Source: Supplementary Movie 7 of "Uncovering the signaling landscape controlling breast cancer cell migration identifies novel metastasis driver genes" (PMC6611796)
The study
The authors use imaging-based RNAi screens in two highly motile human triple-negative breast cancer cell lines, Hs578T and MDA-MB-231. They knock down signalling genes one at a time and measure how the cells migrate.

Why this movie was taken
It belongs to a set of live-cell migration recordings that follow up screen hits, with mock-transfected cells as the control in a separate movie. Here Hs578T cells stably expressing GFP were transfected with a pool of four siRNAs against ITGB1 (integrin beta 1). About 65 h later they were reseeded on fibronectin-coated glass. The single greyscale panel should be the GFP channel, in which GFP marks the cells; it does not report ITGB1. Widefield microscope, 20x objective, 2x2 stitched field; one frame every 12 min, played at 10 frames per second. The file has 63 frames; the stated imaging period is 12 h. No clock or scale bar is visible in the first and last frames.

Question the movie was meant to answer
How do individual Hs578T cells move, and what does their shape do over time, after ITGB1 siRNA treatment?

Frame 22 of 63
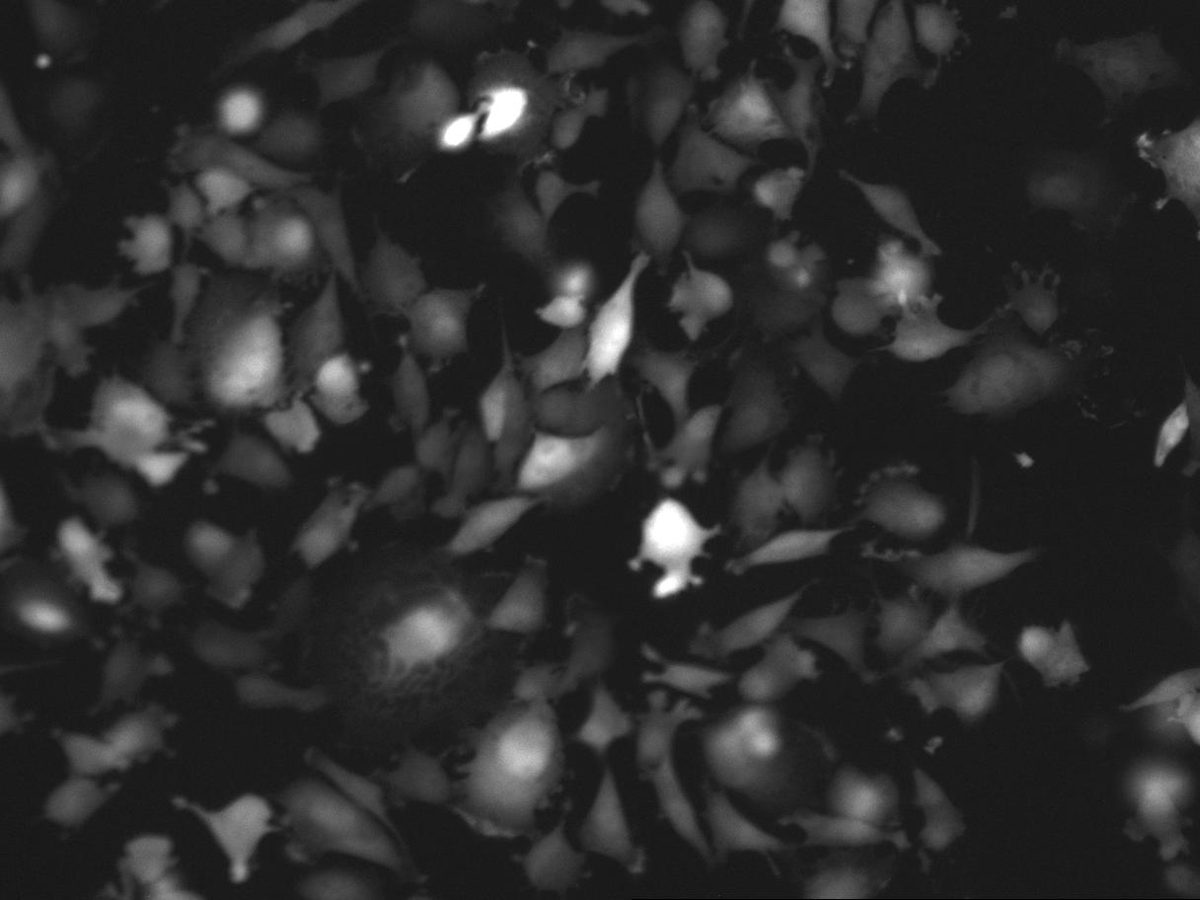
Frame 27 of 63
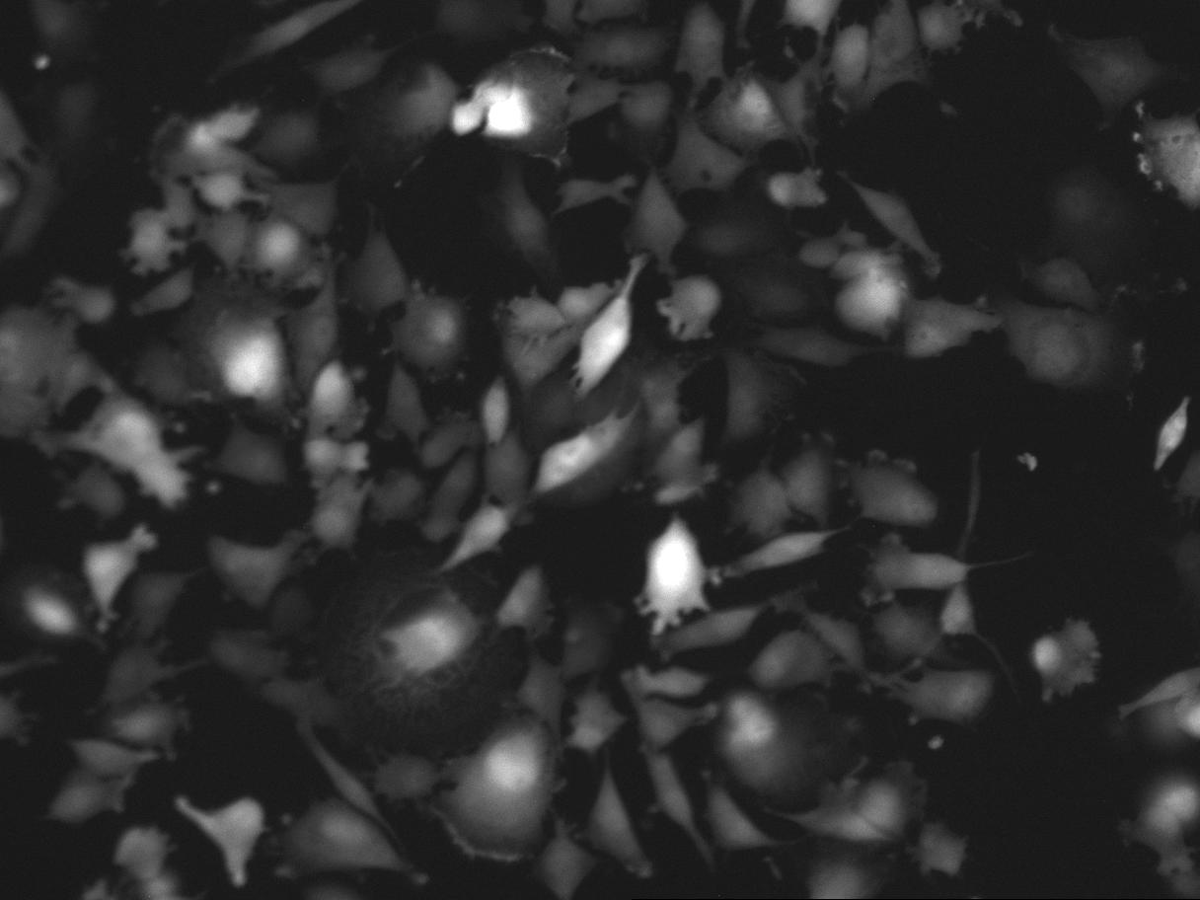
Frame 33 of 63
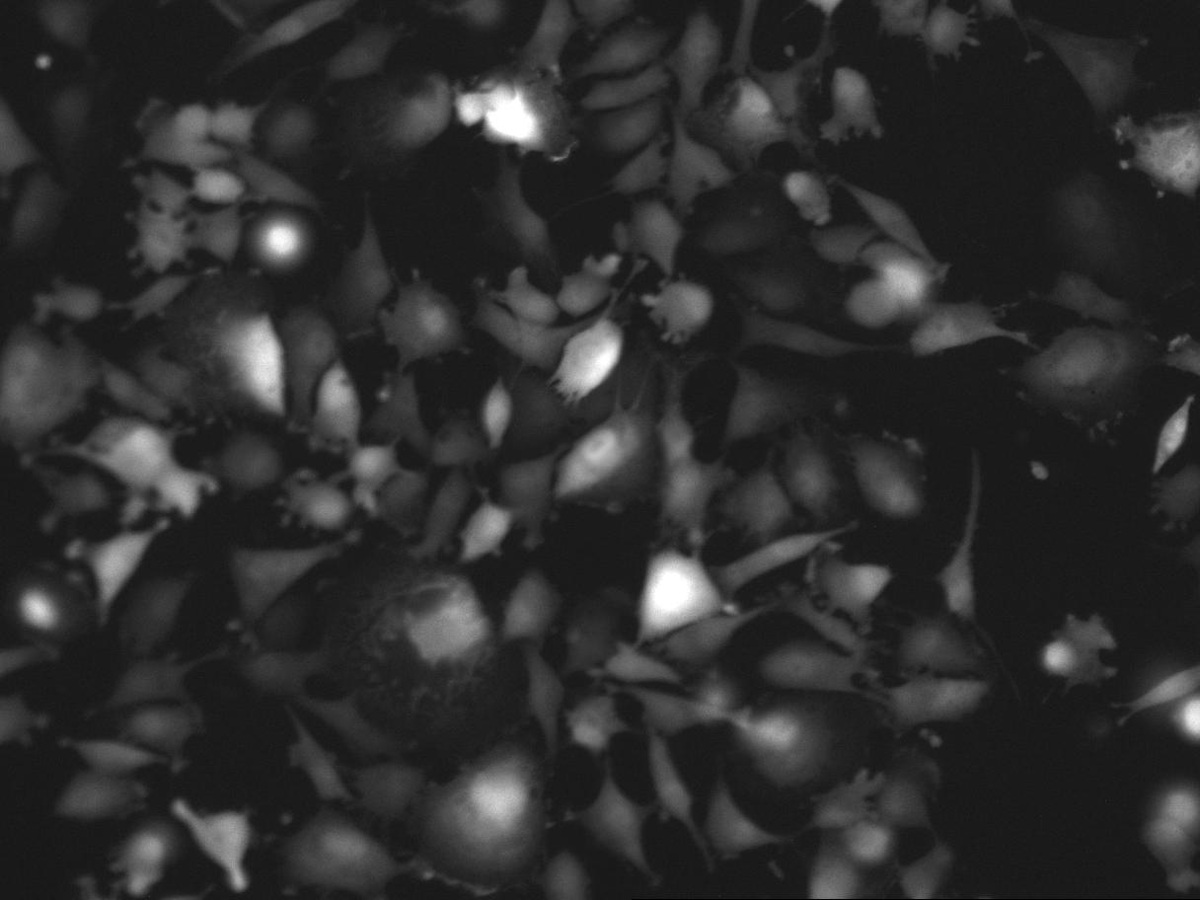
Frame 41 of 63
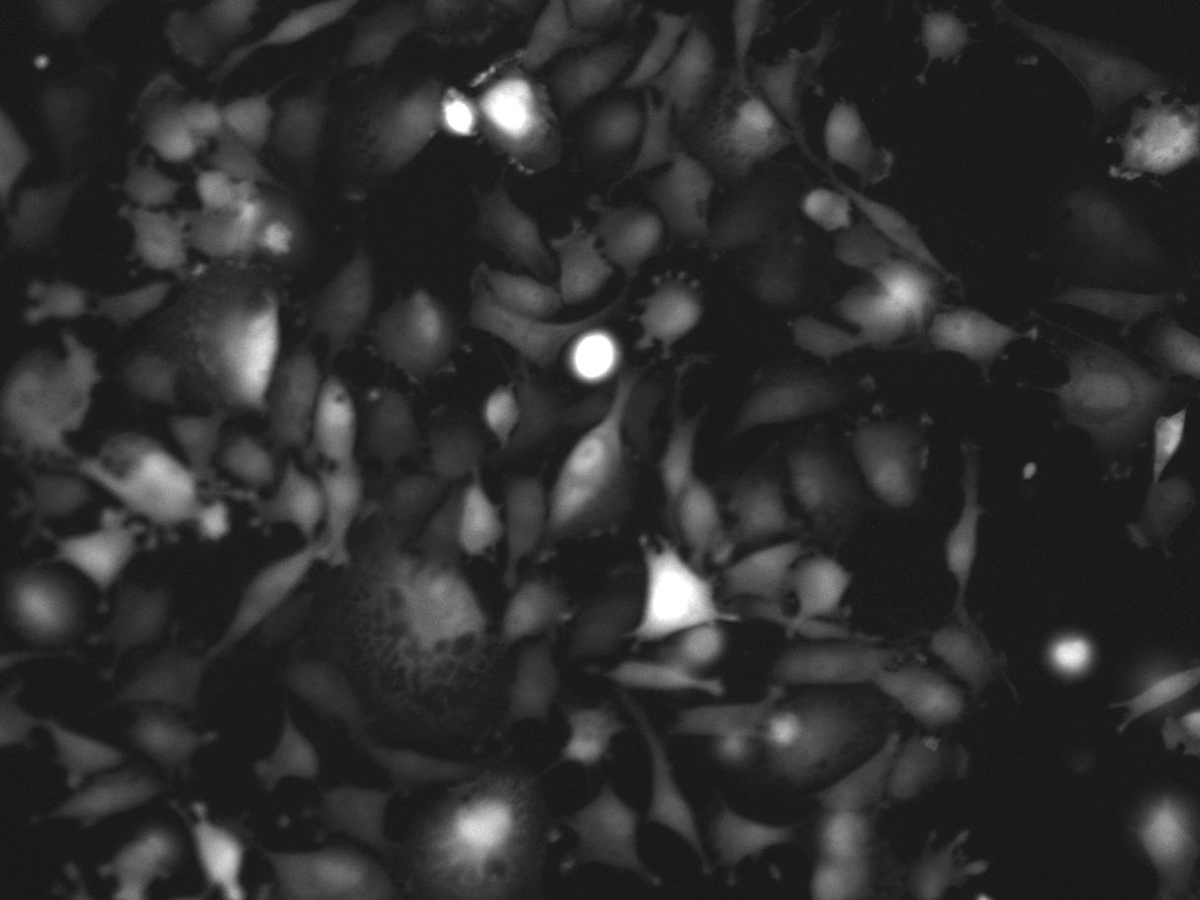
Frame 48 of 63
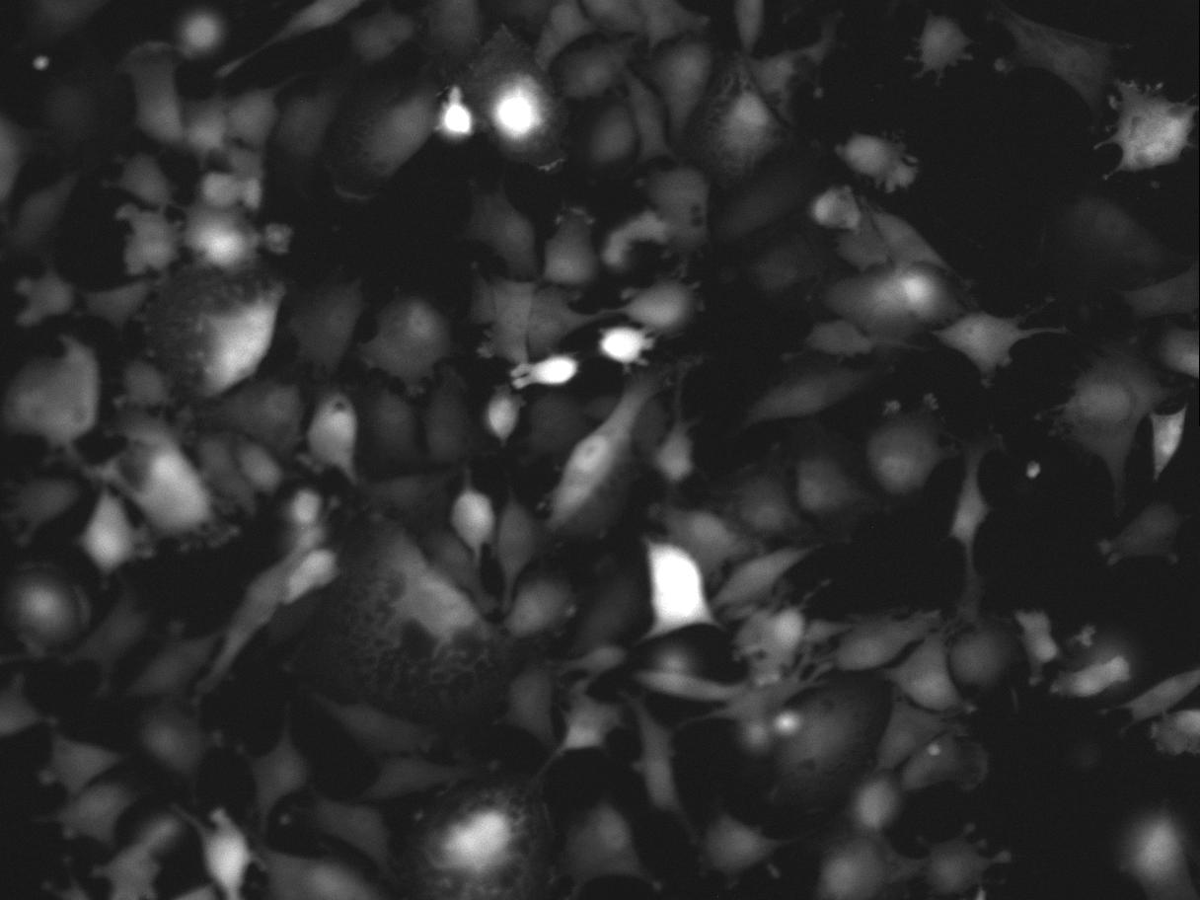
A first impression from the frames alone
A network of GFP-excluding holes and one large dark pocket appear in the largest giant cell. Early on, this cell has a bright compact centre and a nearly smooth, faintly textured skirt. From about frame 29 a dark notch opens beside the centre. By frames 33-48 the skirt contains a high-contrast, worm-like network of dark gaps. By frames 50-63 a sharply bounded dark pocket lies against the lower side of the centre, which has become dimmer and off-centre. Free GFP is excluded from membrane-bound compartments, so this could be vacuoles, swollen macropinosomes or endosomes, a dense organelle network, or true holes in a sheet losing its grip. Failed beta 1 recycling or poorly anchored membrane are guesses. Thinning of the cell or a small focus change could reveal structures that were already present, and neighbours lying under the sheet could produce part of the pattern. The notes do not explain it.

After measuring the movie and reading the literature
Giant cell's skirt develops a dark-gap pattern
In one very large cancer cell treated to lower integrin beta 1, a faint lacework of dark gaps became about two and a half times as extensive over half a day, but what the gaps are, and whether losing that integrin caused them, was not tested.

What was not tested comes first: there is no membrane, fluid or organelle marker, no z-stack, no second siITGB1 Hs578T field and only one comparable mock giant. Neither the identity of the dark gaps nor their cause can be shown from this movie.

What is seen is clear but concerns one cell. The largest cell has a thick bright centre and a wide, thin skirt, and a dark lacework grows in that skirt in consecutive frames. Narrow gaps fill about 9% of the measured skirt in frames 1-14, 21% in frames 29-35 and 24% in frames 50-56. Field-wide refocusing is not the cause, because neighbours become less sharp meanwhile (0.207 to 0.172).

The first reading needs two corrections. A fainter mesh with small notches is present by frames 5-13. And there are at least two pockets: an upper oval one at about frames 27-33 that disappears, and a lower one that forms from notches from about frame 43 and stays.

Free GFP brightness in widefield reflects thickness as well as exclusion by compartments. Pockets stay above empty glass (31.6 against 25 at frame 50), close to the thin outer skirt. I favour ridges of thick cytoplasm over a thin sheet (about 50%, inferred). Vacuoles or swollen endosomes (about 37%) are nearly as likely: the first pocket has a complete bright rim, notches seem to join, and blur could hide an empty interior. Ridge brightness also dipped before the gaps rose, which a simple outward-flow story does not predict.

The link to integrin beta 1 is weak. Two other giants in the field show only milder mottling. One of two adjacent siMXD1 giants shows sharp dark bays and round spots, and two of two siBPTF giants viewed closely show streaky gaps. The one mock giant is smooth, but dimmer and possibly less well focused. A worm-like network this strong was seen only in the siITGB1 cell, which leaves a real effect possible. My cross-movie scores are too affected by neighbours and exposure to settle it.

The paper uses this assay for migration speed (Fig. 3; Fig. 6); searched text and supplements do not mention the pattern, though other figures stayed unopened. The nearest work opened concerns coalescing macropinosome vacuoles (PMC4329815) and endothelial tunnels (PMC5490010). What remains new is one cell's time course.

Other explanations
1) Membrane-bound GFP-excluding compartments (vacuoles, macropinosomes, swollen endosomes), about 37%. For: rounded notches, bright rim, notches that seem to join; small round dark spots in another cell here and in a siMXD1 giant. Against: most gaps are branched, not round; the first pocket goes within a few frames. No compartment marker. 
2) Through-holes, about 5%. For: sharp edges. Against: signal stays 6-10 levels above empty background, though blur could supply it. 
3) Refocusing alone, about 3%: field sharpness falls, not rises. 
4) Neighbours under or over the sheet, about 5%: they indent the lower-right margin late and could shape the pocket; the mesh is finer than any neighbour. 
5) Specific to ITGB1 loss, about 5% (overlaps 1 and 2): 1 siITGB1 field, 1 mock giant, and related gaps after two other knockdowns.

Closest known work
Nearest opened: PMC4329815 (passages), review of macropinosome vacuolisation. Same: dark cytoplasmic spaces that coalesce in cancer cells. Differs: phase-lucent vacuoles under drug or Ras stimulation with marker evidence; here mostly branched gaps, one transient pocket, no marker. 
Also opened: PMC5490010 (passages), endothelial transcellular tunnels by dewetting. Same: openings in a thin sheet. Differs: true holes after bacterial toxins; here signal stays above background. 
Seen only as search abstracts: PMC9944300 (giant vacuoles as inverse blebs); PMC3118192, PMC11790599 (methuosis); PMC13455339 (polyploid giant cancer cells, autophagy). 
What is left as new: only the description of one Hs578T giant with this time course; no mechanism.

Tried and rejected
Band-pass contrast: same rise, but bright-edge halos contaminate it; replaced by the closing-based gap fraction. Sector-restricted score, blur simulation and pattern persistence returned no output and support nothing here. Cross-movie scoring is not a reliable comparison: centres were hand-placed; exposure differs; a siBPTF giant scored 0.211 at frame 1 when its skirt looks mostly smooth, probably from neighbour edges; and the siMXD1 giant with obvious wide bays scored only 0.05-0.10 at frames 1-12, so the score misses wide pockets. The cross-movie conclusion therefore rests on the images. Pocket points drifted in some frames, notably 63.

